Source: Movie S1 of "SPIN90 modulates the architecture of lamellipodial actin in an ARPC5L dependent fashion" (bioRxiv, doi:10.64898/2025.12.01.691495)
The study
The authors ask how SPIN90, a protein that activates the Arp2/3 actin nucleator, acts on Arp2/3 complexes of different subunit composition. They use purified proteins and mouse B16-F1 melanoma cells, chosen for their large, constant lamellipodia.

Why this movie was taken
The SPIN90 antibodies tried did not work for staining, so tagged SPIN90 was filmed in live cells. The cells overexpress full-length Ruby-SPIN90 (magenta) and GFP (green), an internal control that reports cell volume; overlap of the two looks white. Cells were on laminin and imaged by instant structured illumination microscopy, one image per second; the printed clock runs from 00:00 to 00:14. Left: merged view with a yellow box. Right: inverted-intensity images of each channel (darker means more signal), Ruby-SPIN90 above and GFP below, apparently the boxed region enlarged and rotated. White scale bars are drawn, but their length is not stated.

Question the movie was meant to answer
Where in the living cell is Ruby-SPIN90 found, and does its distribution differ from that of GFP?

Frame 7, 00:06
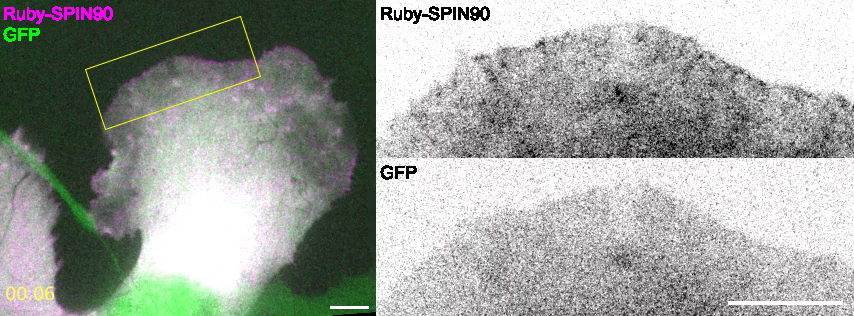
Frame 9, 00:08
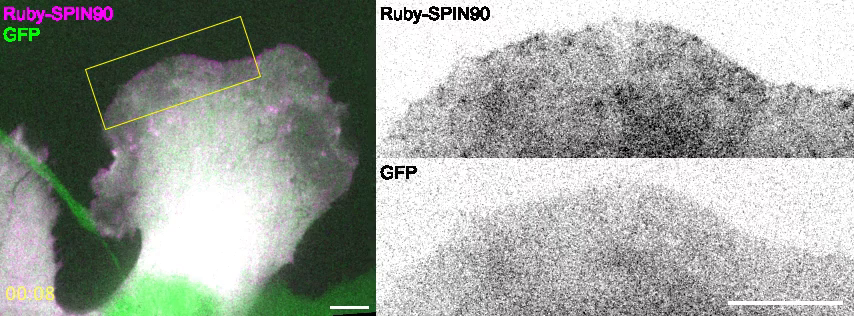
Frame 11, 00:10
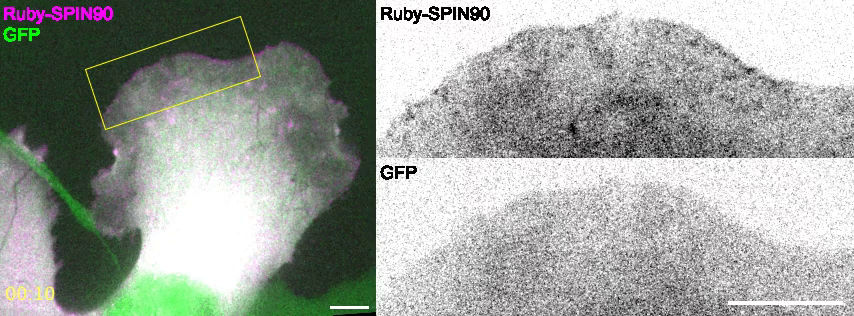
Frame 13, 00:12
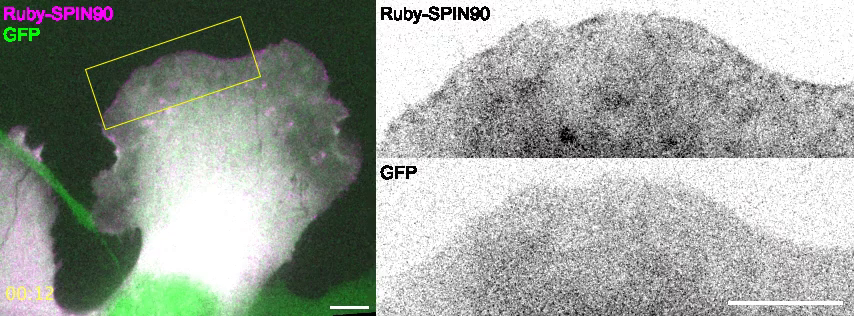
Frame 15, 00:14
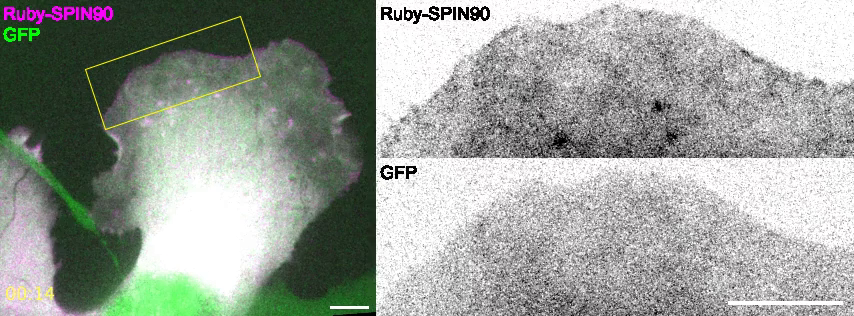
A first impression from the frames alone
A compact SPIN90 focus emerges behind the margin, moves inward and sideways, and slows. Frames: a small, strong Ruby-SPIN90 focus becomes distinct at 00:09-00:10, stays recognisable to 00:14, and drifts inward and slightly toward the outer flank, covering less distance each second. GFP has no lasting match; one GFP spot lies beside it only at 00:13. Background and notes mainly concern the edge, so an internal SPIN90 assembly is unexplained. Inference: it could be an endocytic actin patch, a vesicle with an actin coat, an actin node being decelerated where lamellipodial flow meets the slower lamella, or a cluster caused by overexpression. Established knowledge: SPIN90 has been linked to endocytosis as well as to Arp2/3, so an endocytic site is plausible.

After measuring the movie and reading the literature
SPIN90 spot appears and moves behind the front
In one melanoma cell, the tagged actin regulator SPIN90 gathers on a small spot that appears behind the advancing front and drifts inward and sideways for five seconds; similar internal spots in two other cells carry Arp2/3 more often than chance, but only about half do or fewer, and what this spot is remains untested.

The decisive tests come first: Movie S1 has no membrane, actin or Arp2/3 marker, so the identity of this SPIN90 spot cannot be tested there. Two checks on the other movies and figures also count against a confident reading. Of strong Ruby foci, only 17 of 43 in S3 and 37 of 69 in S4 carry an ArpC5L peak, and a cell expressing Ruby alone also shows internal spots.

What is seen is one focus in one cell. It stands 6-7 noise units above its surroundings in frames 11-15, after a weaker start in frame 10. Its contrast is 0.52, against at most 0.18 for the same track placed elsewhere. It appears 3.5 µm behind the edge without a visible precursor in the three frames before, and travels 0.9 µm in 5 s, inward and sideways. Slowing is not established. GFP is weakly but detectably raised. Other SPIN90 foci exist in the cell from the start.

What could it be? Simple lamellipodial flow fits poorly: the paper plots wild-type rearward flow near 2.5 µm/min, and this focus moves at about 10.7. Local texture flow is faster than that and, just in front, roughly parallel to the focus, but its peaks are weak. An endosome or endocytic carrier is the leading reading, at about 45%, because GFP-SPIN90 has been filmed with Rab5 on moving endosomes. Association with Arp2/3 is supported as a tendency in two cells: Ruby exceeds offset controls at ArpC5L foci, and overlap exceeds chance in both directions tested from the Ruby side. In S4, a Ruby-free neighbour makes bleed-through unlikely. But most ArpC5L foci lack focus-level Ruby, and comparable drift was seen in 0 of 9 S3 tracks and 1 of 25 S4 tracks. Tag or overexpression accumulation stays a serious rival, at about 30%.

One separate lead remains. S4 uses the SPIN90 fragment without the Arp2/3-binding region, yet it marks some ArpC5L puncta, and such puncta are visible in the siSPIN90 cell shown. This suggests recruitment upstream of Arp2/3 binding, but rests on one cell without a volume or tag-only control.

The paper shows spots in Figs 3B, 4, 5, 6F and 7, while the passages found discuss only the edge and retrograde flow. The deciding experiment is Ruby alone beside low-level Ruby-SPIN90, with ArpC5L and Rab5 or clathrin markers.

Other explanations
1. Accumulation of the Ruby tag or overexpressed protein, in an endolysosome or as a cluster (30%). For: Ruby alone gives several bright internal spots (Fig. 7F); tagged protein is overexpressed and endogenous staining failed. Against: in that figure Ruby-SPIN90 shows many small spots rather than a few large ones (one cell each); ArpC5L correlation exceeds chance. That correlation is not decisive, because Ruby-filled endolysosomes could themselves carry Arp2/3.
2. Actin node carried by lamellipodial flow and slowed (10%). For: inward component; texture near the front shifts about 2 px/s (0.09 µm/s); masked flow just in front is (-3,+3) px/frame, similar to the focus, though weak. Against: 0.18 µm/s is about 10.7 µm/min, whereas plotted wild-type rearward flow is about 2.5 µm/min (Fig. 7D); oblique path; slowing not established.
3. Autofluorescent or pigment-related granule (7%). For: melanoma line; weak GFP excess; some foci bright in both merged channels (unreliable colour mixing). Against: GFP excess is small.
4. Local thickening (5%). For: GFP contrast 0.127. Against: Ruby contrast 0.52.
5. Noise or codec artefact (2%). Against: coherent over six frames and seen in the merged panel in frames 12-15.

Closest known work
Nearest: PMC6802610 (opened, passages). GFP-SPIN90 colocalises with CFP-Rab5 on dynamically moving EGF endosomes; SH3 domain binds Gapex5. Same: tagged SPIN90 on moving internal spots. Left as new: such a spot behind a B16 lamellipodium without added EGF in the imaging medium described, and above-chance overlap of SPIN90/Nter foci with ArpC5L; spot identity unproved.
PMC3858329 (opened, passages): SPIN90 knockdown and variants alter Rab5 endosome formation and movement. Differs: HeLa cells, EGF, 5 s sampling, no ArpC5L.
PMC9858492 (opened, keyword search): ArpC5 isoforms; no text on internal puncta found.
PMC12422587 (abstract only): fungal Dip1 in endocytic patches. PMC3380866 (abstract only): WASH/Arp2/3 endosome domains, no SPIN90. PMC2639383 (abstract only): Arp2/3 puncta in filopodia and lamellipodia.

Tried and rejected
Slowing: not established. Carriage from the margin: no precursor in frames 7-9. Zero GFP: rejected. NeonGreen bleed-through: unlikely in S4, untested in S3. Repeat of fast drift: 0 of 9 in S3, 1 of 25 in S4. My first reading that the S1 focus is simply one of the ArpC5L puncta: weakened, because most full-length Ruby foci lack a detected ArpC5L peak and Ruby alone makes spots. Co-movement by time-swapped positions: one moving track per movie, uninformative. GFP at merged-panel Ruby foci in S1/S2: z about 2-4.5, unreliable colour mixing. GFP texture flow: no usable peak. Edge position at x=240: corrupted, unused.

